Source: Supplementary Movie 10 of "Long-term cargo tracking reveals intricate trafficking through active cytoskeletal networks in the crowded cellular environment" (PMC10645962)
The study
The authors use interferometric scattering (iSCAT) microscopy, a label-free method, to follow many vesicle-like cargos moving along the cytoskeleton in living COS-7 cells (monkey kidney) and to see how they travel through crowded cytoplasm.

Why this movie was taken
It is one of three movies (8 to 10) following one "dimeric cargo", two cargos travelling as a pair, over about 130 s. No drug treatment is mentioned for it. Both panels are greyscale and appear to show the same area: left, apparently the static-background-removed image (SBR-iSCAT), showing moving and still structures; right, apparently the time-differential image (TD-iSCAT), where objects faster than about 200 nm/s appear as dark and bright spot pairs (dark to bright gives the direction) and still or slow ones fade. Panel identities are inferred from their appearance. Raw images were taken at 50 Hz; the printed clock runs from 58.00 to 125.92 s. The scale bar length is not stated in the text available.

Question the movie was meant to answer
How does the paired cargo move during this part of its journey, and how does it behave relative to structures around it?

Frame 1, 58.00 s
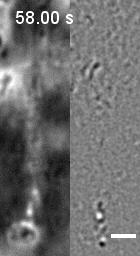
In this COS-7 cell, membrane-bound cargos are hauled through crowded cytoplasm along cytoskeletal tracks. In mammalian cells generally, long runs follow microtubules, with kinesins pulling mostly outward and dynein toward the cell centre [PMC9452499], while actin, ER and larger organelles can obstruct a cargo or hold it. Contrast here comes from light scattering without labels, so neither the motors nor the cargo's molecular identity can be read directly. The movie follows a dimeric cargo, to ask whether its members stay together and how they pass or pause at structures in their path.

At 58 s, two strongly scattering bodies lie close together beside a much larger ring-shaped structure, probably a big vesicle or vacuole, which matches the large obstacle the authors describe. The two bodies are probably separate cargos. The companion movie of 36 to 64 s shows the dimeric cargo leaving the ring, meeting an elongated cargo head-on at about 48 to 55 s and turning back; the body nearer the ring is most likely that dimer and the farther, elongated one the cargo it met. The nearer body's differential signal suggests movement toward the ring. Another signal at the ring's rim shows local motion there, and a separate elongated structure is shifting farther along the field. The dimer's fainter partner cannot be resolved here.

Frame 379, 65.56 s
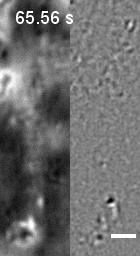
The two cargos advance toward the ring one after the other, a stop-and-go pattern more like transport with pauses than free diffusion. The nearer body, probably the dimeric cargo, creeps slowly to about 62.8 s, then steps forward by about a quarter of the scale bar at around 63 to 64 s until its signal merges with the ring's rim. The farther, elongated body, probably the cargo that met it head-on, stays almost still until about 64 s, then follows, its differential signal ordered dark to bright toward the ring. Their spacing widens when the first moves and partly recovers when the second follows. Because they probably arrived from opposite sides, two separate cargos using the same or neighbouring tracks fit better than a tether, and the first one's departure may simply have freed the path.

The farther body also goes from elongated to compact, perhaps because it reoriented, changed focus or consists of two close particles. The ring barely moves as a whole, so it is probably an obstacle or docking site. Overlap at the rim could be contact or passage above or below it; fusion cannot be inferred.

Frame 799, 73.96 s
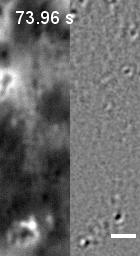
The elongated cargo pauses beside the ring, then resumes and skirts its flank, as a cargo might when it is held up and then carried around or past an obstacle. In other mammalian cells, shifts of a vesicle around its microtubule coincide with steric obstacles and may help in getting past them [PMC5482975]. After the shift at 65 to 66 s it sits nearly still from about 67 to 71 s, and its differential signal fades. A strong dark-to-bright pair at 72.5 s marks renewed motion in the same direction, and by 74 s the cargo lies alongside the ring, separated from its rim. A temporary tether, crowding or a switch between motors or tracks could each produce this pause; the images cannot separate them.

Meanwhile the bright body at the rim, probably the dimeric cargo, stays put throughout, held by the ring or simply without engaged motors. The two therefore behave independently. The skirting cargo looks elongated, with a brighter rear and fainter leading end, and dims at 74 s, probably through a change in height or orientation, since scattering contrast depends on both. The ring holds its place despite persistent local motion at its far edge.

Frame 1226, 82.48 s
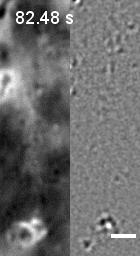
The elongated cargo beside the ring creeps along its flank, then makes a fast step that brings it against the rim, so its stop-and-go transport continues close to the obstacle. From 74 to about 78 s it stretches along its path and closes the gap with only weak differential signal. At 79.6 s a strong dark-to-bright pair marks a quick shift along the flank, and by 81 s its image joins the rim as a pointed extension. Motor pulling against a tether or crowding could produce this slow-then-fast pattern, though overlap at different heights could also explain the apparent contact.

The bright body at the rim, probably the dimeric cargo, then stirs after some 17 s of standing still. From about 81.4 s it gives strong, clustered differential signals, dims, stretches and shifts sideways along the rim toward the other cargo, so by 82.5 s it begins to peel off the outline. Renewed motor engagement or a nudge from the arriving neighbour could start this; local rim deformation is less likely, because a compact body moves rather than the whole outline. The ring itself stays put.

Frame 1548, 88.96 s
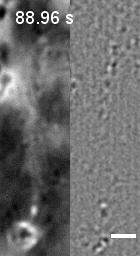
The cargo that had been held at the rim, probably the dimer, now turns round, breaks away from the ring and heads back along the path it came by. The authors report that it goes on toward the cell body, so dynein is the likeliest motor, though no motor is visible here. The body stretches at about 83 s, a gap opens by about 85 s, and by 86.5 s it stands clear as an elongated body. From about 86 s a fainter particle rides about half a scale bar ahead of it, with its own weaker differential signal, so the pair is now resolved. Progress is slow overall, with strong differential signals at 84.6 and 87.9 s marking sideways shifts. At 89 s the dark-to-bright order points directly away from the ring.

The pointed extension, the cargo that skirted the flank, stays behind until about 87 s, then merges into the rim as the ring looks rounder. Active signals along that side could be this cargo slipping around the ring or the rim relaxing. The two cargos that stood together at the ring have thus separated. They lay within a fraction of a scale bar of each other at the rim, so an exchange of identities cannot be fully excluded.

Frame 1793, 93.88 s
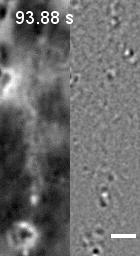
The two cargos at the ring now head off in opposite directions, as separately driven cargos could. The dimer pauses from about 90 to 91.5 s, when its differential signal nearly vanishes, then resumes with a strong dark-to-bright pair at 92.2 s pointing away from the ring, toward the cell body in the authors' account. Its fainter partner keeps about half a scale bar ahead through the pause and the restart, and both stop and start together, as linked particles would and a fixed structure would not.

Meanwhile the cargo that skirted the ring reappears as a bright spot on the flank by about 89.4 s, stays nearly in place until about 91.4 s with vigorous differential signal, then slides around the rim and projects from its far side by 93.9 s. This favours a cargo slipping around the ring over simple rim relaxation. It keeps the general direction in which it first approached, so it is getting past the obstacle while the dimer has reversed. Motors of opposite direction, or one motor type on differently oriented tracks, could explain the split. The ring itself hardly moves, so it behaves as an obstacle the cargos negotiate rather than push along.

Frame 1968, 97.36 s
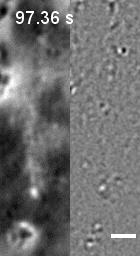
The dimer creeps on away from the ring, while the other cargo leaves the ring on the opposite side. That second cargo's projection is still visible at 94.5 s, with a strong differential signal at the field's edge. It is gone by about 95 s, so it most likely travelled out of view, and the ring closes to a smooth outline without shifting. This strengthens the case for a separate cargo rather than rim deformation.

The dimer advances only about 0.3 of the scale bar in 3.5 s, and its differential signal nearly fades around 95.2 to 96.2 s, consistent with drag, a tether or weakly engaged motors. Its fainter partner creeps ahead at the same pace, still about half a scale bar away, so the two slow as one unit.

At 96.4 to 96.9 s a thin, curved differential signal runs sideways from the cargo, and it weakens by 97.4 s. A filament or ER tubule probably swung there briefly, perhaps a crossing track, but attachment to the cargo is not shown.

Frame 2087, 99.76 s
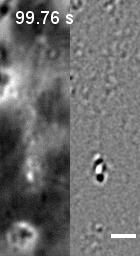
The dimer switches from creeping to a sustained run away from the ring, as expected if motors engage or a drag is released. It covers about 0.65 of the scale bar in 2.4 s, three to four times its earlier average pace, speeding up most at about 98.2 s, and keeps a strong dark-to-bright signal with no obvious pause. It follows the line of the faint strand, which supports the strand as its track, probably a microtubule or bundle. The fainter partner accelerates with it and stays just over half a scale bar ahead in both panels, with its own weaker differential pair. Two cargos in line fit this better than optical side lobes, since no matching spot trails behind.

The thin sideways signal returns at about 97.6 to 97.8 s, as the run begins, then disappears by 98 s. The cargo may have tugged a filament or ER tubule, though a link is unproven.

From 98.1 to 99.3 s another, faster object runs the same way, farther along, suggesting nearby tracks of similar polarity. The ring stays put as its local motion weakens.

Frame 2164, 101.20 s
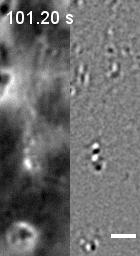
The dimer keeps running toward the cell body as two particles carried as one unit. It covers about half a scale bar in 1.4 s, near the top pace of its earlier burst, with no visible pause, so its motors probably stay engaged. The fainter partner ahead, seen both as a spot in front of the bright body and as a second dark-to-bright pair, advances with it at a nearly constant spacing of a little over half a scale bar, and the two pairs become closer in strength as the trailing signal weakens. Shared membrane, a tether or a common set of motors could keep the spacing.

The dimer closes on another faint spot that stays fixed near the strand, a possible next obstacle. Farther along, a second object moves the same way from about 100.1 s, supporting tracks of similar polarity. The ring stays in place, with flickering local motion at its far edge.

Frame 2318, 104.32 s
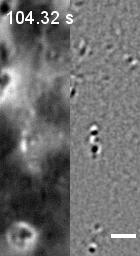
The dimer slows on its run toward the cell body, then speeds up as it passes a fixed structure. It covers about 0.7 of a scale bar in 3.1 s, slower on average than the preceding run. It is slowest around 102.3 to 103.4 s, and stronger differential signals at 103.8 and 104.3 s accompany the recovery. Crowding, a brief contact or fewer engaged motors could explain the slowdown.

The faint spot I flagged as a possible obstacle stays still but lies beside the path, and the bright body comes nearly level with it by 104.3 s. The cargo drifts slightly to the other side, so its track may curve here, or it may be steering around the spot.

The fainter partner keeps nearly constant spacing through both slow and fast phases, and paired differential signals advance with it. Two cargos sharing a tether, membrane or motor set fit best. The ring holds its place, with only local motion at its edges.

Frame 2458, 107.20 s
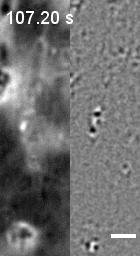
The dimer keeps moving away from the ring and past the fixed spot it had reached, so that structure did not capture it. It covers about 0.8 of a scale bar in 2.9 s, close to its previous average. The pace is still uneven: the bright body advances steadily until about 105.3 s, creeps until 106.2 s, then speeds up again. Varying motor engagement or local crowding could explain this.

The two particles keep roughly the same spacing, but the line joining them tilts as the bright body's path bends one way and then back. The faint leading particle turns first, which is how two linked cargos would round a curve on one track. A shifting filament or a slight rotation of the pair could look similar. Side lobes of a single particle would not explain a resolved leader that turns first.

By 107.2 s, the leader has reached another faint spot that stayed fixed until then, and their images blend, so contact is possible but unproven. The ring stays in place, and its local motion quiets around 106.7 s before returning.

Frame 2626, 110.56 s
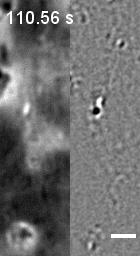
The dimer continues in steps, now alongside the dense, strongly scattering region at the edge of view. It covers about 0.7 of a scale bar in 3.4 s, slightly slower than before. It moves at a moderate pace to about 108.5 s, nearly stalls near 109 s, then accelerates to its fastest of this stretch by 110.5 s, as expected if crowding or motor number varies along the track. The leader's differential signal moves past the fixed spot it had reached, so any contact there did not hold it.

Spacing between the two particles stays nearly constant until about 109.5 s, strengthening the case for a linked pair. By 110 s the leader's own spot fades against the brighter background, and by 110.6 s the trailing body advances while the leader's signal hardly does, and its dark-to-bright order turns sideways. The leader may have met resistance or swung as the pair rotated, although overlapping signals could distort the spacing.

Ahead, a faint branching strand fades in the same 109.4 to 110 s and weak streaks appear in the differential signal, so a filament or ER tubule may have moved or left focus, or part of that strand was the leader's image. The ring holds its place.

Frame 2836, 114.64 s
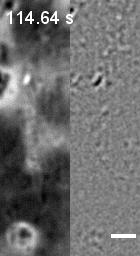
The paired cargo runs, stops, then resumes along a bent path, covering about 1.2 scale bars in 4.1 s. It runs steadily until about 112 s and nearly stalls around 112.6 s, when its differential signal fades. A strong signal at 113.3 s marks renewed motion, its dark-to-bright order now slanting toward the large, strongly scattering structure it is passing, and by 114.6 s it has slowed again.

The pair probably reoriented during the stall. The bright body dims and broadens crosswise at 112.6 to 113.3 s, and the two in-line signals become one wide band lying obliquely across the direction of travel. Linked cargos swinging side by side would look like this, as at a track crossing, bend or obstacle where motors on one member let go or engage another filament. A height change could contribute to the dimming, and blending means continued linkage can no longer be judged from spacing. The sideways turn at 110.6 s may have been the start of this rotation. The ring stays put, its local motion fading by the end.

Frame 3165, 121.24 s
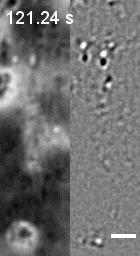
The dimer creeps on from its last slowdown, bursts past the large scattering structure and slows again without being captured. It barely advances until about 115.7 s, is fastest from about 116 to 117 s, creeps from 118 to 121 s, then steps on away from the ring at 121.2 s with a strong dark-to-bright pair, covering about 0.8 of a scale bar overall.

The oblique signal swings back into line with travel by 115.8 s and the body stretches along its path, as if the pair realigned with a track after its turn. It also dims, perhaps through a height change. A leader is no longer clearly resolved, so continued pairing is likely but unproven.

Traffic here is bidirectional. A smaller particle probably passes about half a scale bar to the side of the dimer at about 120 s, going the opposite way, toward the ring; interference is unproven. Another neighbour on the other side comes toward the ring from about 119.2 s, stops level with the dimer at about 120.9 s and turns straight back. It can be followed without a gap, so it reversed; opposing motors or a track switch would fit. The ring stays put as its rim motion returns.

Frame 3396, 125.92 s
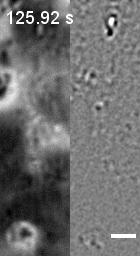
The dimer keeps travelling toward the cell body in bursts to the end of the record, leaving the large scattering structure behind. It covers about 1.2 scale bars in 4.7 s, faster than in the previous interval. It advances unevenly until about 123.6 s, stalls until about 125 s as its differential signal fades, then lunges forward with a strong dark-to-bright pair. Intermittent motor engagement or a brief tether would both fit.

At 122.8 s the body slants and looks two-lobed, with extra differential lobes ahead, so two linked particles remain likely; by 123.6 s it is a single elongated body again, probably realigned with its track.

The small particle travelling the other way continues, drawing over a scale bar closer to the ring by 124.4 s, so neither stopped the other. Another particle heads toward the ring on the other side of the track at about 123.9 to 124.3 s. The neighbour that had reversed apparently outruns the dimer until about 122.8 s. Oblique streaks behind the dimer at 125.1 s may be a swaying filament or ER tubule, with no sign that it is attached. The ring, passed early on, has stayed put.

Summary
In this COS-7 cell, membrane-bound cargo moves in bursts and pauses, as expected when motors pull along cytoskeletal tracks through crowded cytoplasm. Motors and tracks are inferred, since the contrast is only scattering. At 58 s two separate cargos approach a large ring-shaped structure, probably a vacuole. The companion movie indicates that the nearer is the dimeric cargo, turned back by a head-on meeting with the other. The dimer stands at the rim from about 64 to 81 s while the other cargo pauses and skirts the ring's flank. The dimer then turns round and is clear of the rim by about 86.5 s; the other cargo slides around the ring and leaves view by about 95 s. The dimer creeps until about 97.5 s, then runs along a faint strand, probably a microtubule or bundle, and from 86 to about 109.5 s a fainter partner leads it by roughly half a scale bar. It stalls and turns oblique around 112 to 114 s, realigns by 116 s, passes a large scattering structure, and lunges onward at 125.9 s. From 89 s it covers about seven scale bars. The authors report that this run leads to the cell body, so dynein is the likely motor. The ring never shifts appreciably.

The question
The movie answers this largely. The dimer's stop-and-go motion is clear: standing at the ring (64 to 81 s), creeping away from it (89 s), running at 99.8 s, and in a new burst at 125.9 s. It passes nearly stationary structures after pausing or slowing near several, and none holds it permanently. Contact is unproven because objects may overlap at different heights. Pairing is well supported from about 86 to 109.5 s: the partner keeps its spacing through creep, pause and run. The oblique turn at 112 to 114 s suggests the two rotate as a unit. After that, the members are only intermittently distinguishable. While the dimer sits at the ring its partner is not resolved, so its identity there rests on continuity with the companion movie.

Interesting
First, two cargos that had met head-on both negotiate the ring and leave it in opposite directions (83 to 95 s): one gets past on its original heading, the dimer reverses. The cargos may carry different motors, or the ring may lie at a track crossing. The divergence is fairly sure, its cause is not. Labelled microtubules, with dynein or kinesin inhibition, would test this.

Second, the pair turns oblique during a stall, then realigns as it runs (112 to 116 s). One member may have engaged another filament while the other let go. I am moderately sure of the rotation and unsure of its cause. Two-colour cargo labels with three-dimensional tracking and labelled tracks would separate rotation from height change.

Third, a thin sideways signal appears at 96.6 s and returns at 97.7 s, as creeping gives way to a run. A filament or ER tubule may have been tethering the cargo. The timing is suggestive, but this is one event. Simultaneous ER and microtubule imaging, repeated across many run onsets, would show whether release precedes acceleration.

